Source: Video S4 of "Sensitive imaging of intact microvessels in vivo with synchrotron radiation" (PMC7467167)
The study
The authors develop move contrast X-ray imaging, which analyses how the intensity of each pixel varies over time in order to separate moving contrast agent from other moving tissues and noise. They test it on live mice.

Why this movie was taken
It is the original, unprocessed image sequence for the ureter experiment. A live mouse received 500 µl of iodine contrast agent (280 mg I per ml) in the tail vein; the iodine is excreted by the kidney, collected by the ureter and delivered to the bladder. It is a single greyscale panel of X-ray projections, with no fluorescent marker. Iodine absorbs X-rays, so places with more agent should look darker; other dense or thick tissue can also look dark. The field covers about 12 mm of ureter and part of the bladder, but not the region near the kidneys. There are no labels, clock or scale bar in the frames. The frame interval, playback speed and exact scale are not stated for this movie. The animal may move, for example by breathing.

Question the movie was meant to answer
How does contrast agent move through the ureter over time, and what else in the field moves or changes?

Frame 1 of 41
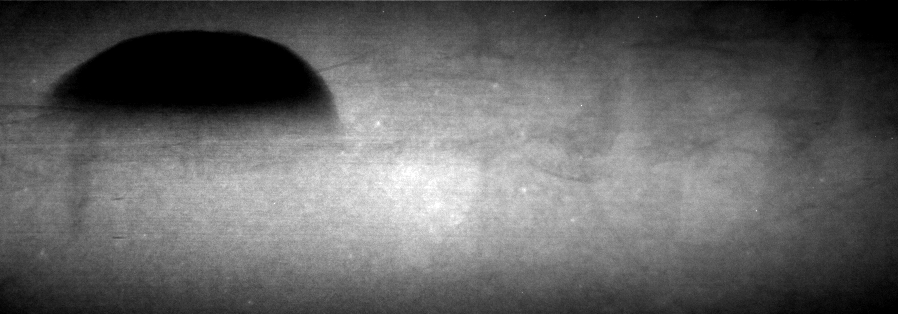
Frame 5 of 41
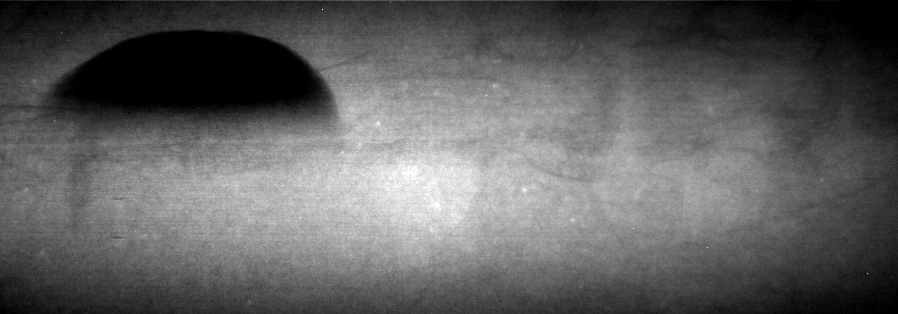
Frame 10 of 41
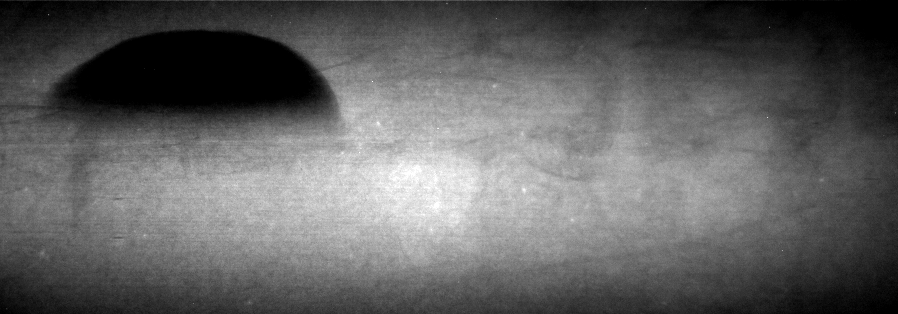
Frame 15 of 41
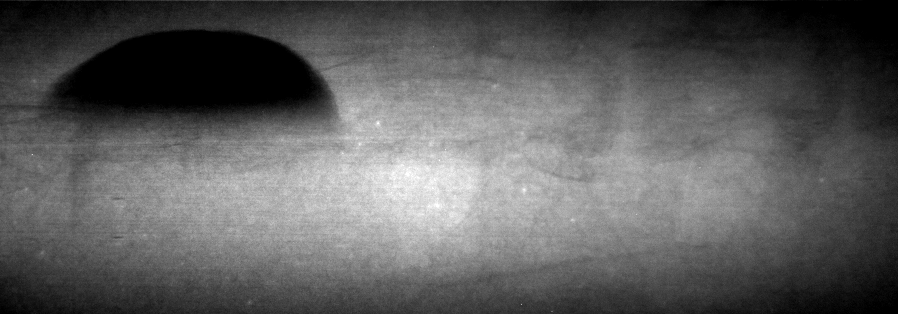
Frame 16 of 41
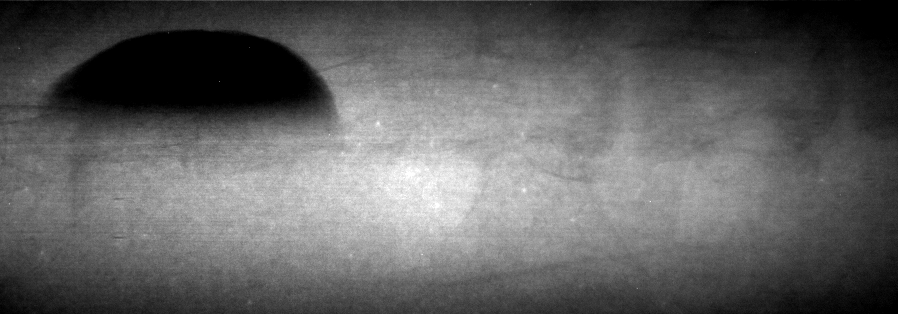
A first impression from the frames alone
The strip may be a plume of heavy urine sinking through dilute urine to the dense layer. Frames: the strip runs nearly at right angles to the flat, faded boundary of the dense layer. It starts as a continuous column, is lost from its outer part first and is faintest near frame 24. It then returns as an inner patch (from about 27) and an outer patch (from 34). From about 39 the inner patch stretches toward the layer. Established knowledge: iodinated urine is denser than dilute urine and can layer. Inference: if the flat boundary is a density level, gravity lies along the strip. The strip would then be a falling column with two sources, and the next bolus comes just after the last column has drained. That makes the bladder interior a stratified tank fed from above, which the background does not describe.

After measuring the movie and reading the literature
Contrast urine creeps toward the bladder's dense layer
In an X-ray movie of one live mouse, contrast-laden urine at the bladder base creeps in a narrow slow column toward a flat dense layer in all three columns seen, which fits heavy urine sinking, although the direction of gravity was never recorded.

Three things could not be tested: which way gravity pointed, whether the strip lies inside the bladder lumen (one view only), and whether its density enters the dense layer. The rows nearest the layer show no gain.

Urine leaves each ureter in pulses and enters the bladder near its neck. Here the mouse excretes concentrated iodine, and the bladder holds a black pool with a flat edge. Between that edge and the opposite side lies a faint dark strip. The question was whether it is heavy urine sinking.

The strip is real, and density in it moves toward the pool in 3 of 3 columns, all in one mouse. The column present at the start drains from its far end: half-decay passes in order from row 235 at frame 4 to row 170 at frame 20, 4.3 +/- 0.25 pixels per frame, while the nearer part first gains. It is faintest near frames 22-25, with a residual shadow. The upper ureter's pulse then starts a patch near y 175 at frames 26-27, which drifts toward the pool and reaches rows 138-148 in breathing-matched frames. The lower ureter's pulse starts a patch near y 240 at frames 33-34. Its far edge stays fixed while its near edge advances 3.8 +/- 0.35 pixels per frame. Control columns are flat.

Why it moves is inferred. Both new patches grow on the pool side only, 3.44 against 0.08 and 1.62 against -0.01. However, the lower ureter's end already points partly that way, so a jet would do the same; only the upper one, whose end is nearly horizontal, argues for sinking. The lower front also slows from 6.5 to 2.7 pixels per frame, as a spent jet might, and its densest point stays at the outlet. In favour of sinking, the old column keeps draining toward the pool when no pulse is arriving, and the pool's edge stays level while its sides shift. The horizontal beam and a stage photograph that seems to show a mouse on its side fit gravity along the strip, with the picture upside down.

The paper displays the strip in Fig. 7 without describing it in the text I read. The nearest other paper opened shows settled uric acid sediment in a patient's bladder. What is left as new is the timed movement from each ureter's end toward the layer. Sinking is my preferred reading at about 70%. The idea that each pulse follows just after the last column drains rests on one cycle.

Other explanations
(a) Ureteral jets or muscle-directed squirts: about 15%. For: lower ureter points partly toward the layer, and the outer front slows from 6.5 to 2.7 px/frame. Against: the nearly horizontal upper hook's density still goes to the layer, and the old column keeps draining that way with no bolus arriving.
(b) Contrast filling and leaving a tube or fold (bladder neck, trigone groove, ureter within the wall): about 10%. For: fixed x, residual shadow, one view. Against: both outlets feed the pool side; inner density moves sideways by 9 px.
(c) Fading in place by dilution: about 2%. Against: ordered half-decay and moving centroid; one fixed-shape component still explains much of the early decay (singular values 1.52, 0.37).
(d) Breathing, exposure or overlap artefact: about 3%. Against: local background, flat controls, breathing-matched frames. Rows next to the layer are affected.

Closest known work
PMC7467167 (source, opened): nearest; same data and shows the strip in Fig. 7 without describing it. New here: the direction, speed and order of movement.
PMC9913993 (opened): hyperdense urine sediment lying along the posterior bladder wall on a patient's CT; same idea of dense matter settling, but a uric acid sediment, a still scan, no entry from the ureters.
PMC8546741 (opened, keyword passages): ureteric jet frequency by Doppler; same entry event, no sinking.
PMC10204399 and PMC5383231 (opened, keyword passages): CT urography; no passage on layering returned. PMC5738706 (opened): no match.
That excreted contrast is heavy and layers in the bladder is recalled radiology knowledge; I found no open paper stating it.

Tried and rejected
Two-sided background: dropped because the upper ureter crosses the left side in f24-33. Detector specks to fix image orientation: inconclusive. Ellipse and circle fits to the dome: failed because stray dark points entered. Automatic bolus centroid: noisy. Iodine balance between ureter and patch: ureter signal falls from about 60-80 to about 20 but reads 26-68 at f41, too noisy to claim. My first claim that both jets would be mirror images was narrowed after measuring the ureter ends. Ten searches found no contrast plume in a bladder.

